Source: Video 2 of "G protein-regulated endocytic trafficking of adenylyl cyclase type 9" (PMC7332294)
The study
The authors use human HEK293 cells to ask where adenylyl cyclase isoforms are located in the cell, and which of them serve receptors signalling from the plasma membrane or from internal membranes.

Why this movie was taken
It tests a drug tool used in the study. A live HEK293 cell expresses Flag-tagged β2 adrenergic receptor (β2AR), surface-labelled with Alexa 555-conjugated anti-Flag antibody, and Nb80-EGFP, a nanobody biosensor that binds the activated conformation of β2AR. The cell was kept in 100 nM isoproterenol (agonist) for 20 min beforehand; 10 µM alprenolol, a membrane-permeant β2AR antagonist, is added at t = 0. Three panels, left to right: Nb80 (grey), B2AR (grey), merge (Nb80 green, β2AR red, overlap yellow). Spinning disk confocal at 37 °C. The printed clock runs from -150 to 299 s over 450 frames, about 1 s per frame (the methods give 3 s intervals for such imaging). No scale bar is visible in the frames supplied.

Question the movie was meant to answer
Does the distribution of Nb80 relative to β2AR change after the antagonist is added, and if so where and how quickly?

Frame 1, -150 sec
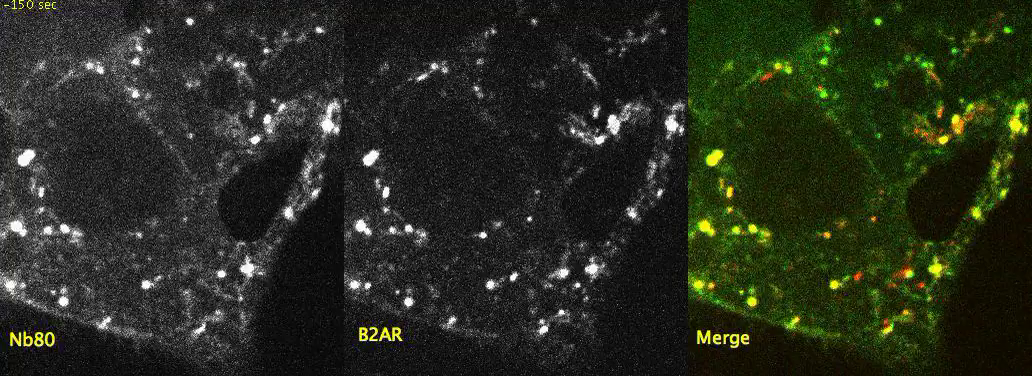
The β2AR in this cell has already been internalised and is still active, as expected after some 20 min in isoproterenol. Agonist binding stabilises a receptor conformation that couples to Gs, which stimulates adenylyl cyclase to make cAMP. From other work, phosphorylation and arrestin then drive the receptor through clathrin-coated pits into early endosomes, where it can signal again before recycling or degradation. Since the anti-Flag antibody was applied at the surface, labelled receptor inside the cell must have come from the plasma membrane. Nb80-EGFP is a soluble cytosolic probe that concentrates where it finds active receptor.

Here β2AR fills many puncta in the peripheral and perinuclear cytoplasm, probably endosomes, and most also hold bright Nb80 above a dim cytosolic pool. Nb80 lines the lower cell edge, with a fainter β2AR line beside it, so some active receptor probably remains at the surface. The match is incomplete: some elongated receptor structures carry little Nb80, perhaps because their receptors are inactive or because moving carriers shifted between exposures, and a few Nb80 spots show little receptor label.

Alprenolol must cross both plasma and endosomal membranes to displace isoproterenol there. If it does, Nb80 should return to the cytosol while β2AR stays on endosomes.

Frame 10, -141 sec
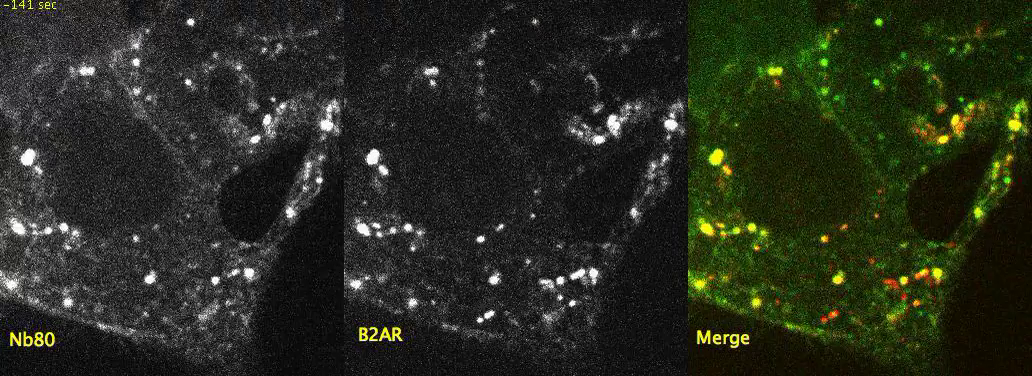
The cell is holding a steady state of active receptor inside a moving endosome network. Isoproterenol is still present and alprenolol is not, and Nb80 stays concentrated on most β2AR endosomes, including the large ones left of and below the nucleus. This shows that Nb80 does not leave over these 9 s without antagonist.

The large endosomes barely move, while smaller receptor carriers in the lower cytoplasm shift and regroup within seconds, probably through motor-driven transport along microtubules, although passage through the focal plane also makes some come and go. Several of these mobile carriers, including a pair near the lower edge, hold little Nb80. Movement between exposures could explain that, but a β2AR spot just below the nucleus stays nearly in place and is also Nb80-poor, so some compartments probably contain fewer Nb80-accessible active receptors.

The β2AR line still accompanies Nb80 along the lower edge, which supports a steady pool of active surface receptor.

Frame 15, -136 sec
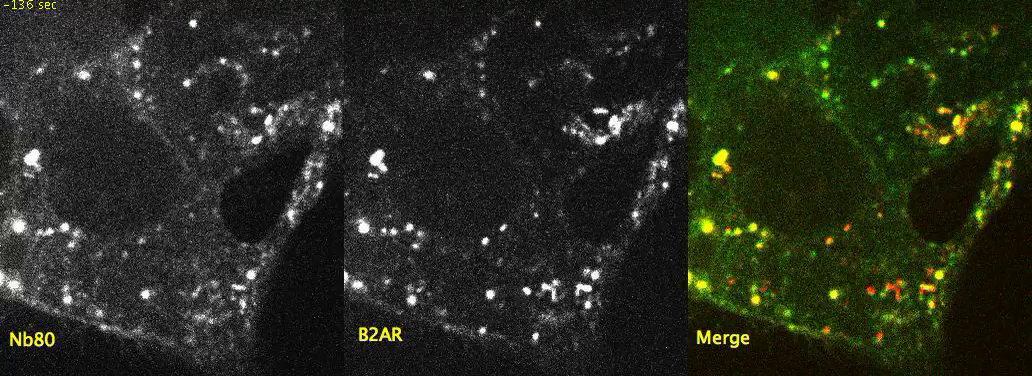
The cell is still transporting β2AR among compartments that differ in active receptor, while the agonist-bound steady state holds. A receptor carrier near the lower edge separates from its small neighbour and travels inward to the edge of the branched receptor cluster in the lower cytoplasm. It is elongated and turns as its path bends, as expected for a motor-pulled carrier on a curved microtubule, though no tracks are labelled.

This carrier stays Nb80-poor throughout, with no matching Nb80 spot trailing it, so movement between exposures is now a weak explanation. A rounder endosome nearby drifts toward the lower edge with its Nb80 still on it. The nearly stationary spot below the nucleus also remains Nb80-poor. Some carriers therefore probably hold inactive receptor, or receptor that Nb80 cannot reach; low Nb80 near the detection limit is also possible.

The cluster itself regroups into forked shapes, perhaps sorting or recycling tubules, or simply adjacent vesicles. The large endosomes keep their Nb80.

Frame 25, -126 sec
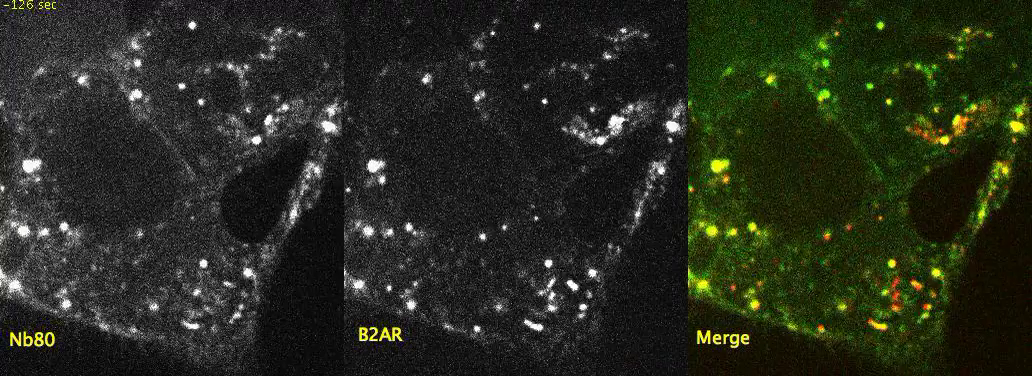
The cell is still moving active β2AR through its endosomes, and activity does not simply follow carrier shape. An elongated, flexible β2AR carrier appears at the base of the branched cluster by -134 sec, then bends and drifts toward the lower edge. Nb80 follows its outline over successive positions, so this moving carrier holds active receptor that the probe can reach. Its source is unclear; it may have entered the focal plane.

The neighbouring branched structure remains Nb80-poor as it changes from a hook to a Y and then a chain of pieces. Tubule fission could do this, but so could separate vesicles sliding past one another. The nearly stationary spot below the nucleus is also still Nb80-poor. These contrasts strengthen the idea that compartments differ in receptor state or Nb80 access, although the cause remains a guess.

The large endosomes and a round one that settles above the cluster keep their Nb80, so the pre-antagonist baseline holds.

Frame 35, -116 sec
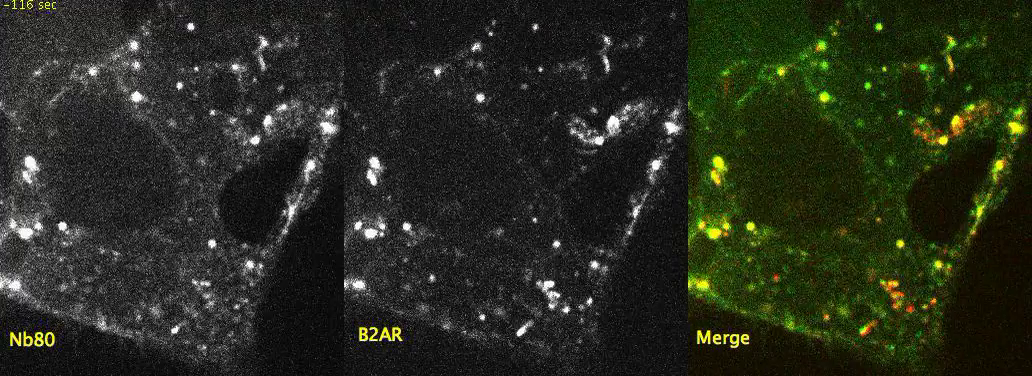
The cell keeps active β2AR moving between compartments, and a tubule-like carrier clearly holds it. In the cytoplasm above the dark gap, receptor forms a thin, branched structure by -119 sec that Nb80 follows along its length. In other work, β2AR recycles through endosomal tubules. A tubular shape therefore does not by itself exclude active receptor, and cannot alone explain the Nb80-poor branched cluster.

That cluster condenses into a clump as a carrier with some Nb80 moves in from the cell's edge. Fusion, or simple crowding below the resolution limit, could account for the mixed signal. The elongated carrier beside it swings through roughly a right angle with little net travel, as if tethered; its Nb80 looks weaker and patchier by the end.

The round endosome above drifts toward the nucleus with its Nb80. At -119 sec its two signals briefly sit side by side, showing the offset that movement between exposures produces. Nb80-poor spots just below the nucleus fade or vanish, probably leaving focus. The large endosomes still hold Nb80.

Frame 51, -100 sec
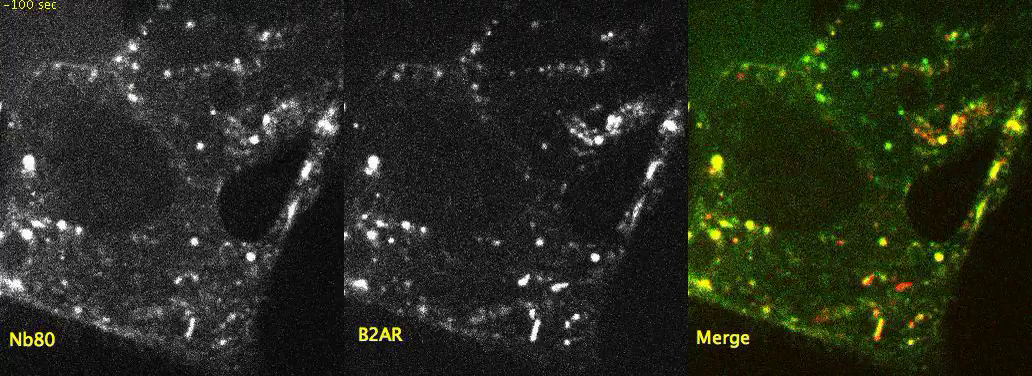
The cell keeps active and Nb80-poor β2AR carriers side by side, which strengthens the case for a real difference between compartments. The clump in the lower cytoplasm opens by -111 sec into a round spot and a bent carrier. The bent carrier then straightens into a short rod that stays Nb80-poor to -100 sec. My earlier suggestion of fusion now looks less likely than crowding. A rod of similar size near the lower edge, probably the flexible carrier seen before, carries Nb80, dims around -108 sec as if leaving focus, and is bright in both signals at -100 sec. Shape and focal depth therefore explain the contrast poorly; receptor state or probe access could.

Below the nucleus, a small Nb80-poor carrier appears, barely moves, then fades, while a round neighbour carries Nb80. At the left, an endosome briefly elongates and ends beside a smaller spot, both with Nb80. This could be fission or a vesicle passing by. The large endosomes remain Nb80-rich.

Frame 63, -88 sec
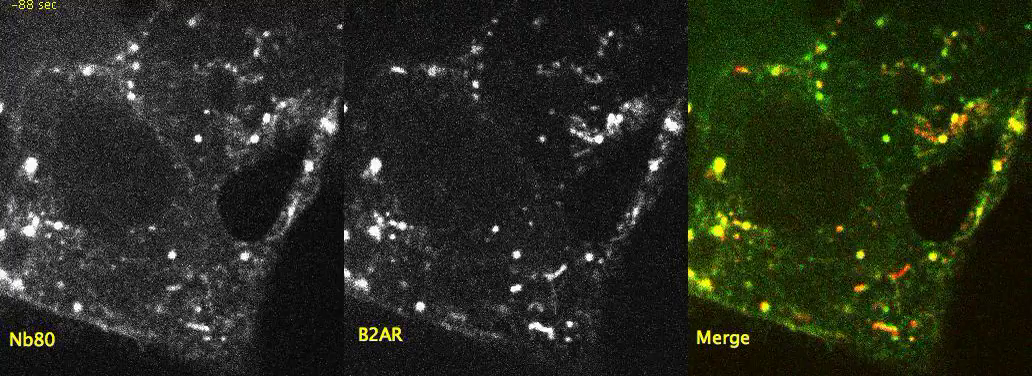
The cell continues its agonist-driven steady state, in which active β2AR and Nb80-poor β2AR share the same small region of cytoplasm. The Nb80-poor rod lengthens by -98 sec, kinks around -92 sec and ends bent, with little net travel. This fits a tubule being stretched or pulled, though a rod tilting into the focal plane would look similar. Below it, the Nb80-bearing rod breaks into spots at -98 sec, is a rod again by -96 sec, and swings through about a right angle by -90 sec. Its quick recovery suggests tilt or blur rather than fission. Nb80 persists along it, but looks weaker relative to receptor than at -100 sec.

Near the nucleus, a small Nb80-poor carrier drifts along the lower border and fades by -92 sec. An elongated Nb80-poor structure is bright at the upper border by -88 sec, so such compartments are not confined to the lower cytoplasm.

The left endosomes crowd together but keep their Nb80, as does the large one.

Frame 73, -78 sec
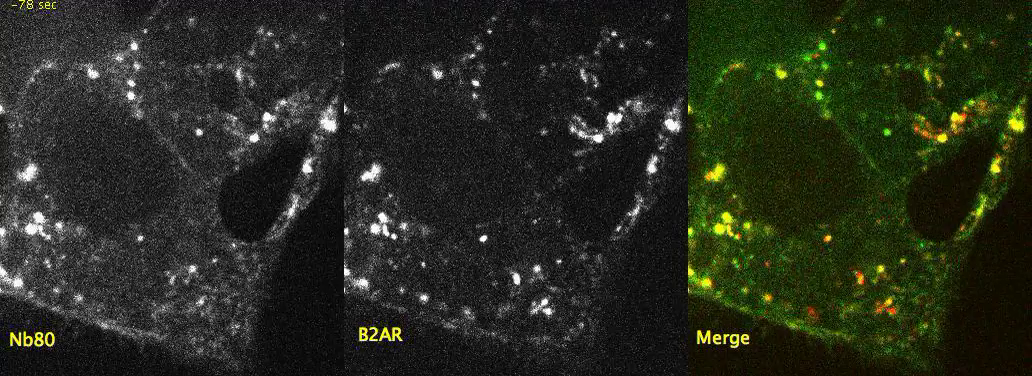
The cell still sorts and moves active β2AR before antagonist, and an Nb80-rich endosome now travels to an Nb80-poor compartment. The round endosome in the lower cytoplasm advances several of its own diameters toward the bent rod, which forks into a Y at -86 sec and then shortens. By -83 sec the rod lies against the endosome like a tail; by -81 sec it is gone and the endosome stays put, still carrying Nb80. Fusion or retraction into the endosome could explain this, but the rod may simply have left focus.

Nearby, a short oblong carrier pivots repeatedly with little travel, as if tethered, and stays relatively Nb80-poor. The lower Nb80-bearing rod breaks up around -83 sec and a clump of spots lies there by -78 sec with weaker Nb80, though I cannot be sure it is the same carrier.

The opposite mismatch also persists: a nearly stationary spot between the nucleus and the dark gap is strong in Nb80 but weak in receptor label, perhaps holding unlabelled receptor. The large left endosomes keep their Nb80, so no general loss has begun.

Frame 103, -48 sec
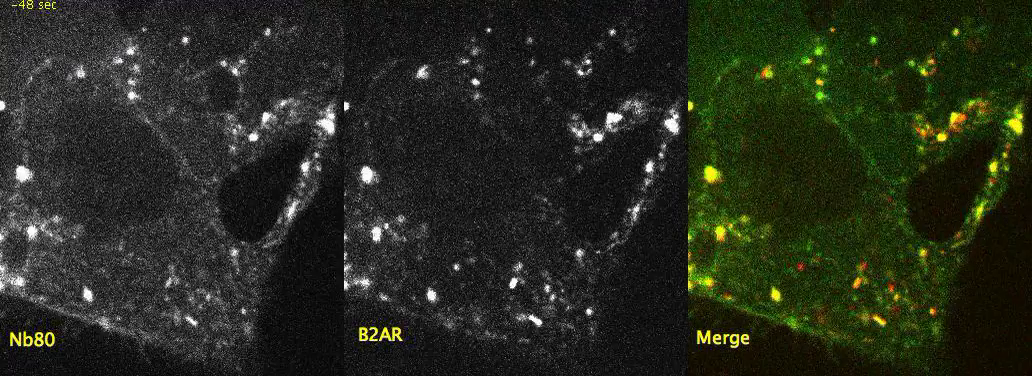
The cell appears to be consolidating active β2AR into fewer, compact endosomes while agonist signalling continues. Left of the nucleus, an elongated endosome becomes compact by -53 sec. Below it, a group that shows extra small spots at -73 sec thins progressively to one dominant endosome with little beside it by -48 sec. Both survivors stay Nb80-rich. Homotypic fusion could do this, but the small members may have dispersed or left focus. Near the lower edge, a round endosome brightens by -73 sec, then hardly moves and keeps its Nb80.

Nb80-poor and Nb80-bearing carriers still share the lower cytoplasm: at -48 sec a rod by the edge carries Nb80, while a small receptor spot above it has almost none.

The Nb80-rich, receptor-poor spot fades after -63 sec, so single spots can vanish without antagonist. It may belong to a neighbouring cell: a thin Nb80 line running from a row of spots to the dark gap is probably a cell–cell contact lined with active surface receptor.

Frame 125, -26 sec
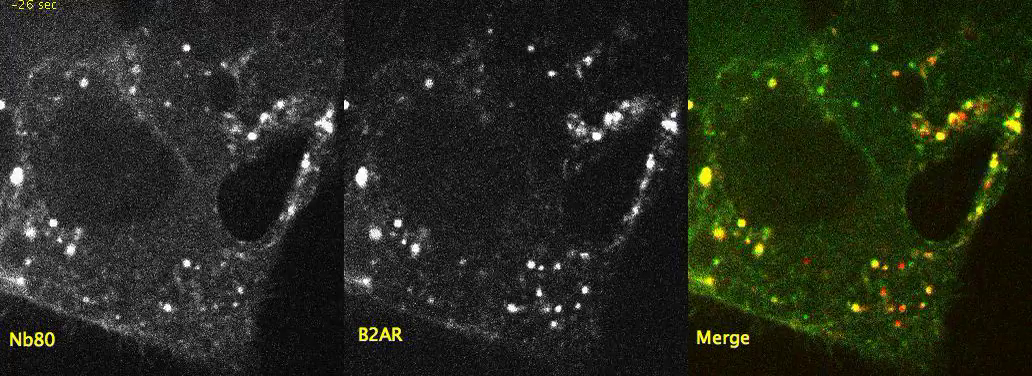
The cell keeps redistributing active β2AR, and an Nb80-rich endosome now moves inward. The round endosome near the lower edge, almost still before, drifts toward the group below left of the nucleus, slowly at first and then faster between -30 and -26 sec, and ends beside it with Nb80 still bound. This is probably motor-driven transport along microtubules. Another compact, Nb80-bearing endosome appears in that group by -44 sec and stays. My suggestion of consolidation into fewer endosomes therefore looks wrong; the group was fluctuating.

In the lower cytoplasm, the Nb80-bearing rod is lost by -44 sec. A string of mostly Nb80-poor receptor spots forms near there by -33 sec, then spreads out. By -26 sec two or three spots in this cluster carry clear Nb80 while neighbours have little, so the mixed population persists.

The spots along the presumed cell–cell contact dim in both signals, which suggests movement or loss of focus rather than receptor inactivation. The large left endosome keeps its Nb80.

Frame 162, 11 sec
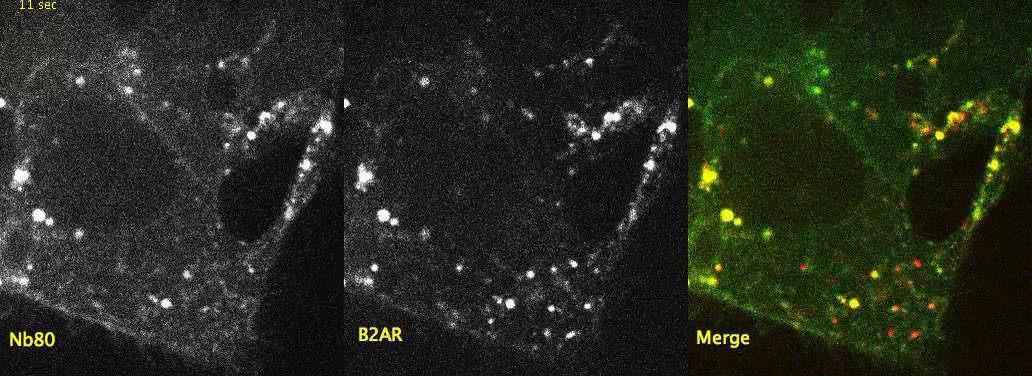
The β2AR in this cell still reads as active 11 s after alprenolol addition. Nb80 remains on the large left endosomes, the bright endosome in the lower cytoplasm, the lower cell edge and the presumed cell–cell contact. The drug may not yet have mixed in and crossed the membranes, or isoproterenol and Nb80 may not yet have dissociated.

Meanwhile, the group below left of the nucleus gathers before the drug arrives: separate Nb80-bearing endosomes draw together by -14 sec, and one large, bright endosome with a small companion remains at 11 sec. Homotypic fusion is plausible, although unresolved docking or loss of focus could look the same. I dismissed consolidation too firmly last time.

An Nb80-poor receptor carrier below the nucleus wanders from -20 sec to 11 sec without gaining Nb80. Most small spots in the lower cytoplasm are also Nb80-poor at 11 sec, but many already were beforehand, so this is not evidence of antagonism.

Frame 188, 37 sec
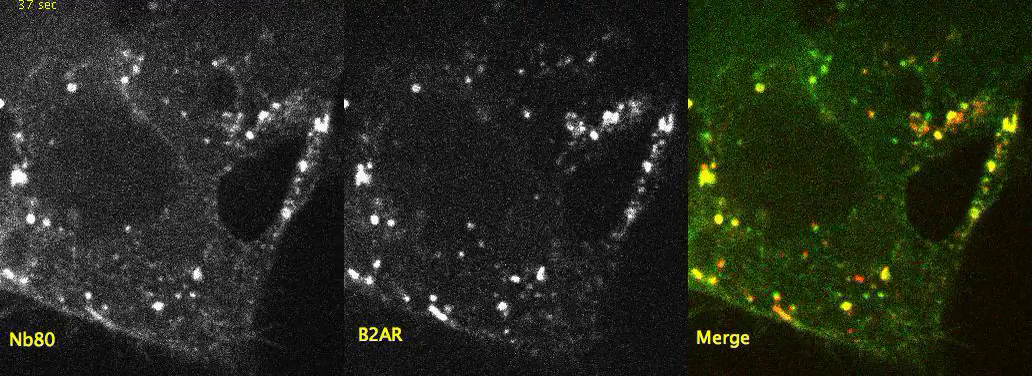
The cell has not visibly lost β2AR activation 37 s after alprenolol. Nb80 remains on the large left endosomes and the bright, nearly stationary endosome in the lower cytoplasm, and still faintly lines the lower edge and the presumed cell–cell contact. If those lines mark active surface receptor, slow crossing of the endosomal membrane cannot alone explain the delay; drug mixing or slow dissociation of agonist and Nb80 probably contributes.

Trafficking also continues. A short, relatively Nb80-poor rod appears near the lower edge by 24 s. Probably the same carrier lies along that edge by 28 s, then lengthens to 37 s with some Nb80 along it. This could be a recycling tubule extending, or a rod tilting into focus. Nearby, Nb80-rich and Nb80-poor carriers still coexist.

Below left of the nucleus, the large endosome and its companion repeatedly touch and separate, ending apart at 37 s. For this pair, transient docking or crowding fits better than fusion. The larger one now looks smaller in both signals, so focus or membrane loss is likelier than inactivation.

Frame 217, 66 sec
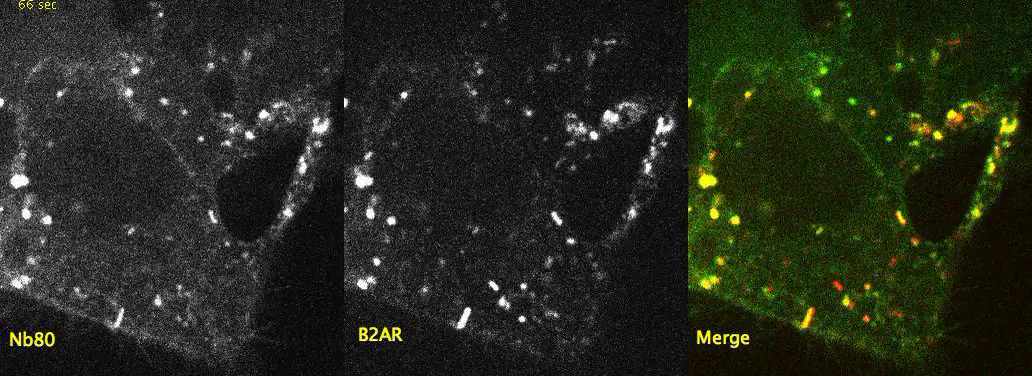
The cell still has Nb80-accessible, active β2AR on its endosomes at 66 s, so a broad antagonist effect has not yet appeared. Nb80 remains on the large left endosomes and the presumed cell–cell contact. Its line along the lower edge looks fainter late in the interval, perhaps early loss from surface receptor, but this is too slight to call.

Individual carriers keep moving. An elongated one in the lower cytoplasm appears to run toward the dark gap by 47 s, then parks there as a short rod with Nb80, which fits transport followed by tethering. The rod at the lower edge swings well past upright by 56 s with little travel and keeps its Nb80, as if anchored. Farther inside, an Nb80-poor rod also pivots.

Below left of the nucleus, the larger endosome of the pair fades from both signals around 56 s and returns with Nb80 by 66 s. Focus therefore explains its earlier shrinkage better than membrane loss.

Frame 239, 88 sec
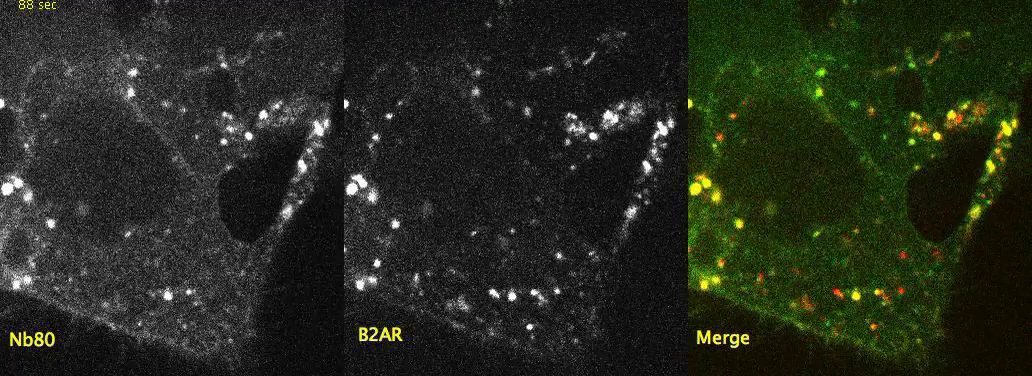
Most endosomes in this cell still hold active β2AR 88 s after alprenolol, but one carrier now loses Nb80 while keeping its receptor. The rod anchored at the lower edge bends into an L by 70 s, lies flat along the edge by 73 s and stretches to 81 s. Its receptor stays bright while its Nb80 weakens to a faint trace by 84 s, before the rod gives way to a diffuse receptor patch at 88 s. The final disappearance may be loss of focus, but the earlier mismatch suggests fewer active receptors. Antagonist could cause this first in a small carrier, yet a rod also looked weaker in Nb80 before the drug, so one case is not proof.

The large left endosomes gain a lobe by 81 s, probably a docking neighbour, and stay Nb80-rich, as does the bright lower endosome. The rod I called tethered by the dark gap had moved inward by 70 s, then faded. Nb80 still lines the lower edge, so my hint of early surface loss is not supported.

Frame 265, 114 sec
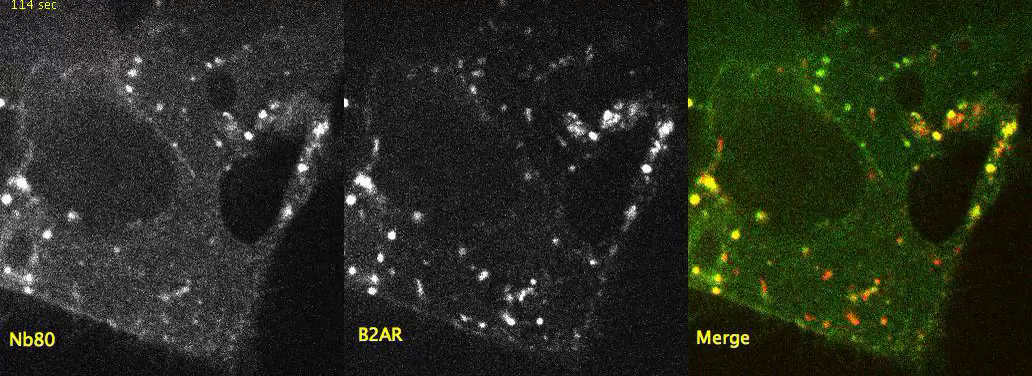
Released Nb80 is now building up in the cytosol, so β2AR inactivation is probably under way 114 s after alprenolol. Diffuse Nb80, still near its pre-drug level at 88 s, is about 20% above it in this cell and 30% in the neighbour bordering the dark gap. A third cell above, with few β2AR endosomes in view, stays level, so brighter imaging or bleaching cannot explain the rise.

Small lower-cytoplasm compartments probably supply some of this probe. The bright, Nb80-rich endosome there gains a string of receptor on one side by 105 s, becomes a rod by 110 s and lies in fragments by 114 s, while its Nb80 fades to a faint line. Tubule extension or focus could contribute, and many of the small Nb80-poor spots nearby were so before the drug.

Loss is partial. The left endosomes rearrange but keep Nb80, and an endosome just below left of the nucleus gradually appears with both signals. Nb80 also persists at the presumed cell–cell contact and lower edge. Two receptor rods, one above the left endosomes and one nearer the lower edge, carry little Nb80, so neighbouring compartments still differ.

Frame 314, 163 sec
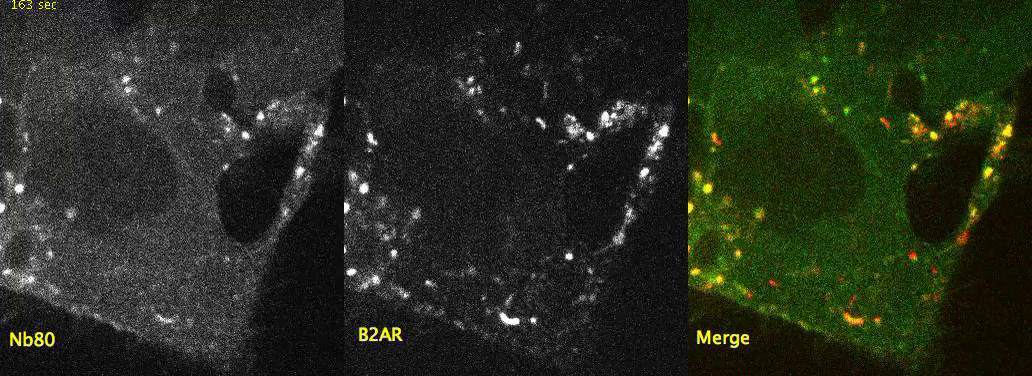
The β2AR population is inactivating broadly: diffuse Nb80 climbs from about 20% to 45% above its pre-drug level by 163 s, while the cell with few β2AR endosomes stays level. This is the cytosolic return expected as alprenolol displaces isoproterenol. Nb80 in the nucleus also rises but lags, at about 30%, probably because the probe passes nuclear pores slowly.

Along the presumed cell–cell contact, Nb80 spots that outshone their receptor label at 114 s now fall slightly below it. At the lower end of the strip bordering the dark gap, receptor persists but Nb80 weakens. Focus loss should dim both signals, so Nb80 leaving the receptor fits better.

In the lower cytoplasm, a receptor-rich rod extends by 122 s, then pivots and bends near the edge for some 40 s with little travel, like an anchored tubule. Its receptor stays bright, but Nb80 along it falls by a third to a half around 145 s, with some left at 163 s.

The large left endosomes crowd together around 130 s, then thin out in both signals, which suggests dispersal or focus. The surviving round one keeps bright Nb80, so active receptor still remains on endosomes.

